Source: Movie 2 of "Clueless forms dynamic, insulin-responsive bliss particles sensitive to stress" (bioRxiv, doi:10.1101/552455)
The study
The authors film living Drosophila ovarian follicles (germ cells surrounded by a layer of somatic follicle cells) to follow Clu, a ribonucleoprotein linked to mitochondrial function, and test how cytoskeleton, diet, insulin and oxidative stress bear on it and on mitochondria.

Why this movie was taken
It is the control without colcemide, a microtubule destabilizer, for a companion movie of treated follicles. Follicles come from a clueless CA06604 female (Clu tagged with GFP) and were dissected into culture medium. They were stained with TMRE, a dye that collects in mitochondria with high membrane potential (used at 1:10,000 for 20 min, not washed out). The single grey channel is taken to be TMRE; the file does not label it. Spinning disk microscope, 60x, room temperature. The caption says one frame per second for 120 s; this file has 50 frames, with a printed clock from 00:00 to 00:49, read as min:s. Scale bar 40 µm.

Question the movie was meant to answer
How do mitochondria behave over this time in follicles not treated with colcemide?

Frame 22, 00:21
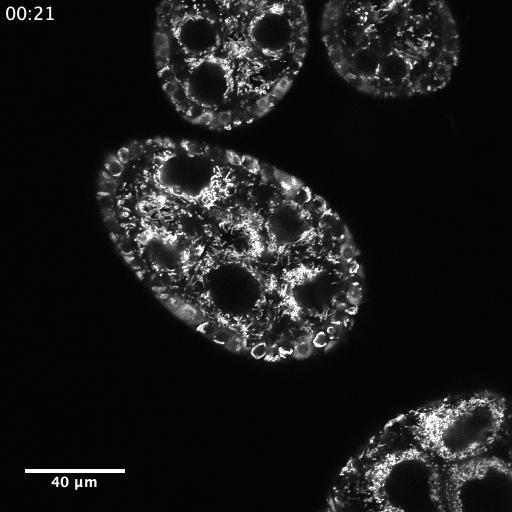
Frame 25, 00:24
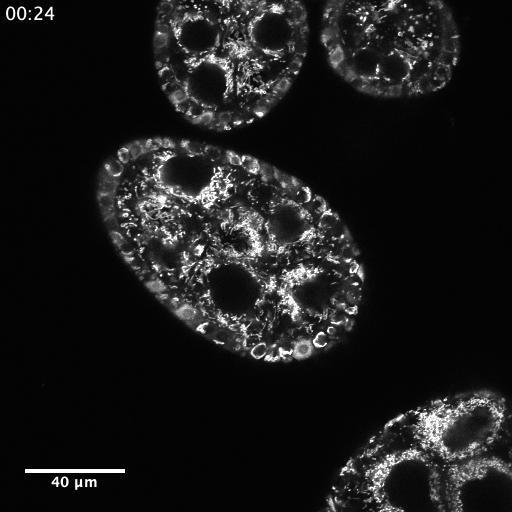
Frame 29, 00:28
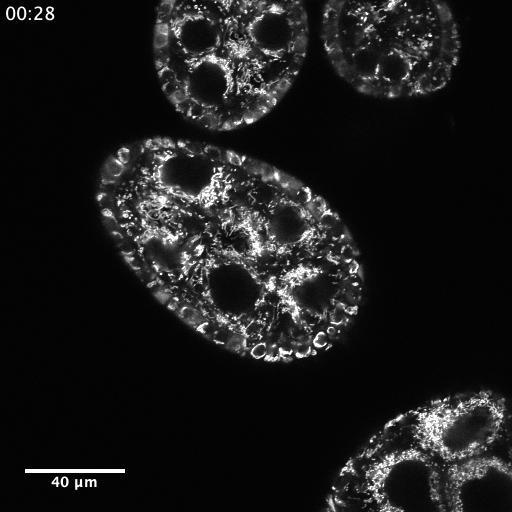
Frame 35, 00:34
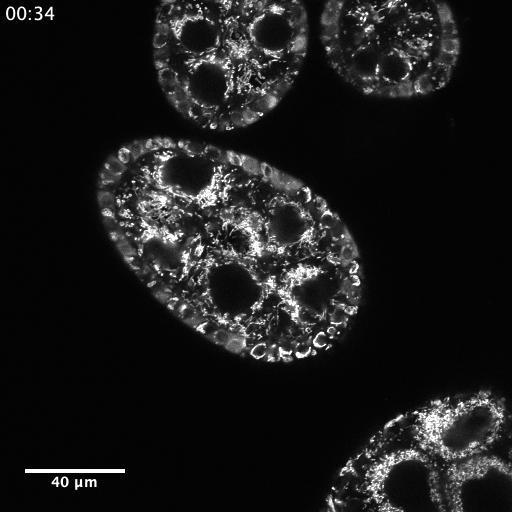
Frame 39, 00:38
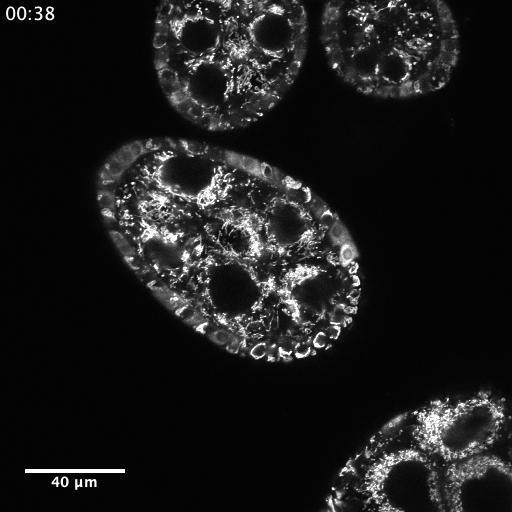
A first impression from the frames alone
A sharply bounded perinuclear neighbourhood of nurse-cell mitochondria discharges as a block and refills in place. Frames: between 00:21 and 00:22 the bright mitochondria beside this nucleus lose nearly half their label (measured in earlier notes) while adjacent clusters stay bright. The label returns in the same place over many seconds. Inference: a large germ cell holds separate mitochondrial domains that depolarize together but do not pass the event to the rest of the cytoplasm. What sets the boundary is unknown: a mitochondrial network, local ROS or calcium, ER or the cell border.

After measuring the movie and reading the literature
One patch of nurse-cell mitochondria dims and refills
Once, in one nurse cell of one fly egg follicle, a crowd of mitochondria on one side of the nucleus lost over half of a charge-sensitive dye, mostly within one second, and regained most of it in place over ten to twenty seconds, while mitochondria elsewhere around that nucleus kept theirs.

Missing tests first. There is no matrix marker, membrane marker, connectivity test or change of light dose, and only one event (1 of 1 nurse cell, 1 movie). Cause and boundary are therefore untested.

What is seen: in the central follicle, mitochondria packed against one side of a nurse-cell nucleus lose 57-60% of their TMRE signal between clock 00:21 and 00:23. One frame step carries 81% of the main block's fall. A second lobe ~15 um away falls with it, but had already lost 13% one frame earlier. Both refill in place with a time constant of 4-5 s; the main block returns to 95-98%, the second lobe only to 81-83%.

It is not focus, drift or a file fault: registration is stable, neighbours keep their pattern and the block's old pattern returns. A filter for this time course finds 723 px at frame 23 and at most 19 at 27 other onsets.

The event is subcellular as far as one section shows. Clusters elsewhere round the same nucleus stay at 0.96-1.04, against the first reader's own refutation.

'Sharply bounded' and 'as a block' are only partly right. The fall is graded, to 0.21 of baseline at the core and 0.51 at the rim, and signal outside falls 4-10% out to ~6 um; haze from other planes may explain this. Of 11 mitochondrial peaks resolvable inside, 5 discharge and 6 keep more than half their contrast; 12 of 13 just outside keep theirs.

I read it as a reversible depolarization flicker. Whether a coupled network or a local chemical signal sets the group is an even bet. Spared mitochondria inside the patch speak for membership of a network. The graded fall, the early second lobe and the paper's Fig. 1F, where fixed germline mitochondria are short separate rods, speak for a signal. One more point against a simple reading: nearby cytoplasm dims slightly instead of brightening, unlike Movie 8's nurse cells, whose nuclei brighten as dye leaves.

'Separate domains' in the plural is not supported. Movie 3 shows none in its left follicle's germ cells but is drug-treated; Movie 8 is too slow.

The paper does not report it; its TMRE figure shows lasting loss under oxidant. Such flickers are well known in cultured cells, myotubes and smooth muscle, often driven by light, which is likely to contribute here (inference). What is left as new is one large example in a Drosophila nurse cell; I found no earlier report in the open abstracts searched. A matrix marker, a membrane marker and a light-dose series would decide it.

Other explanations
1) Local diffusible trigger (calcium, or ROS-induced ROS release) acting on unconnected mitochondria, ~45%. For: graded fall, early dip in lobe 2, separate rods in Fig. 1F. Against: main step within 1 s, no resolved sweep, 6 of 11 peaks inside spared. A follicle cell near by brightens in frame 23, but 10 of 43 frames have such a neighbour. This and coupling are both forms of depolarization, sharing the ~88%.
2) Whole nurse cell in section, ~4%. Against: clusters bordering the same nucleus stay at 0.96-1.04. Cell membership is judged from the nucleus only.
3) Focus change or a clump leaving and returning, ~3%. Against: stable registration, same pattern returns.
4) Dye change without potential change, ~4%. Counts for it: nearby dark cytoplasm does not brighten but falls, 34.9 to 32.7 and 35.7 to 30.3, whereas nurse-cell nuclei in Movie 8 brighten 2.4- to 5.5-fold as mitochondria lose dye under H2O2. Less haze plus dilution into a large cell may explain it.
5) File or display fault, ~1%. Against: local, exponential, no repeated frames.

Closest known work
Nearest: PMC3981180 (opened, passages). Cultured cells: TMRM drops with matrix pH flashes, from single mitochondria to large connected clusters, needing OPA1. Same: fast joint fall, recovery, local cluster. Differs: cell type, pH probe, fusion manipulated.
PMC4244163 (passages): light-induced flickering domains in myotubes; neighbours often repolarize or gain dye. Here nearby signal fell, none gained as a ring.
PMC4655370 (passages): light-induced TMRE flickers outline electrically discrete mitochondria in clusters; even the largest 5% start near 2 um2, far below ~100 um2.
PMC4151091 (passages): laser-triggered TMRE oscillations in cardiac cells.
PMC9720109 (passages): fused networks in annelid germline cysts, static.
PMC13640666 (passages): TMRE in Drosophila nurse cells, signal largely unchanged for an hour; no flicker in passages read.
Left as new: one such event, of this size, in a Drosophila nurse cell.

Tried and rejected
Focus and drift; file faults; saturation; whole-cell event; link to the follicle cell brightening in frame 23 (10 of 43 frames); dye uptake by a ring of neighbours (not found); repeats in germ cells of Movies 2 and 3 (the same kind of detector finds many follicle-cell events). The slow fall at the west edge from frame 20 lies beside a rising patch and does not recover, so I read it as movement. My earlier claims of a sharp edge and a 60% case for coupling did not survive checks.

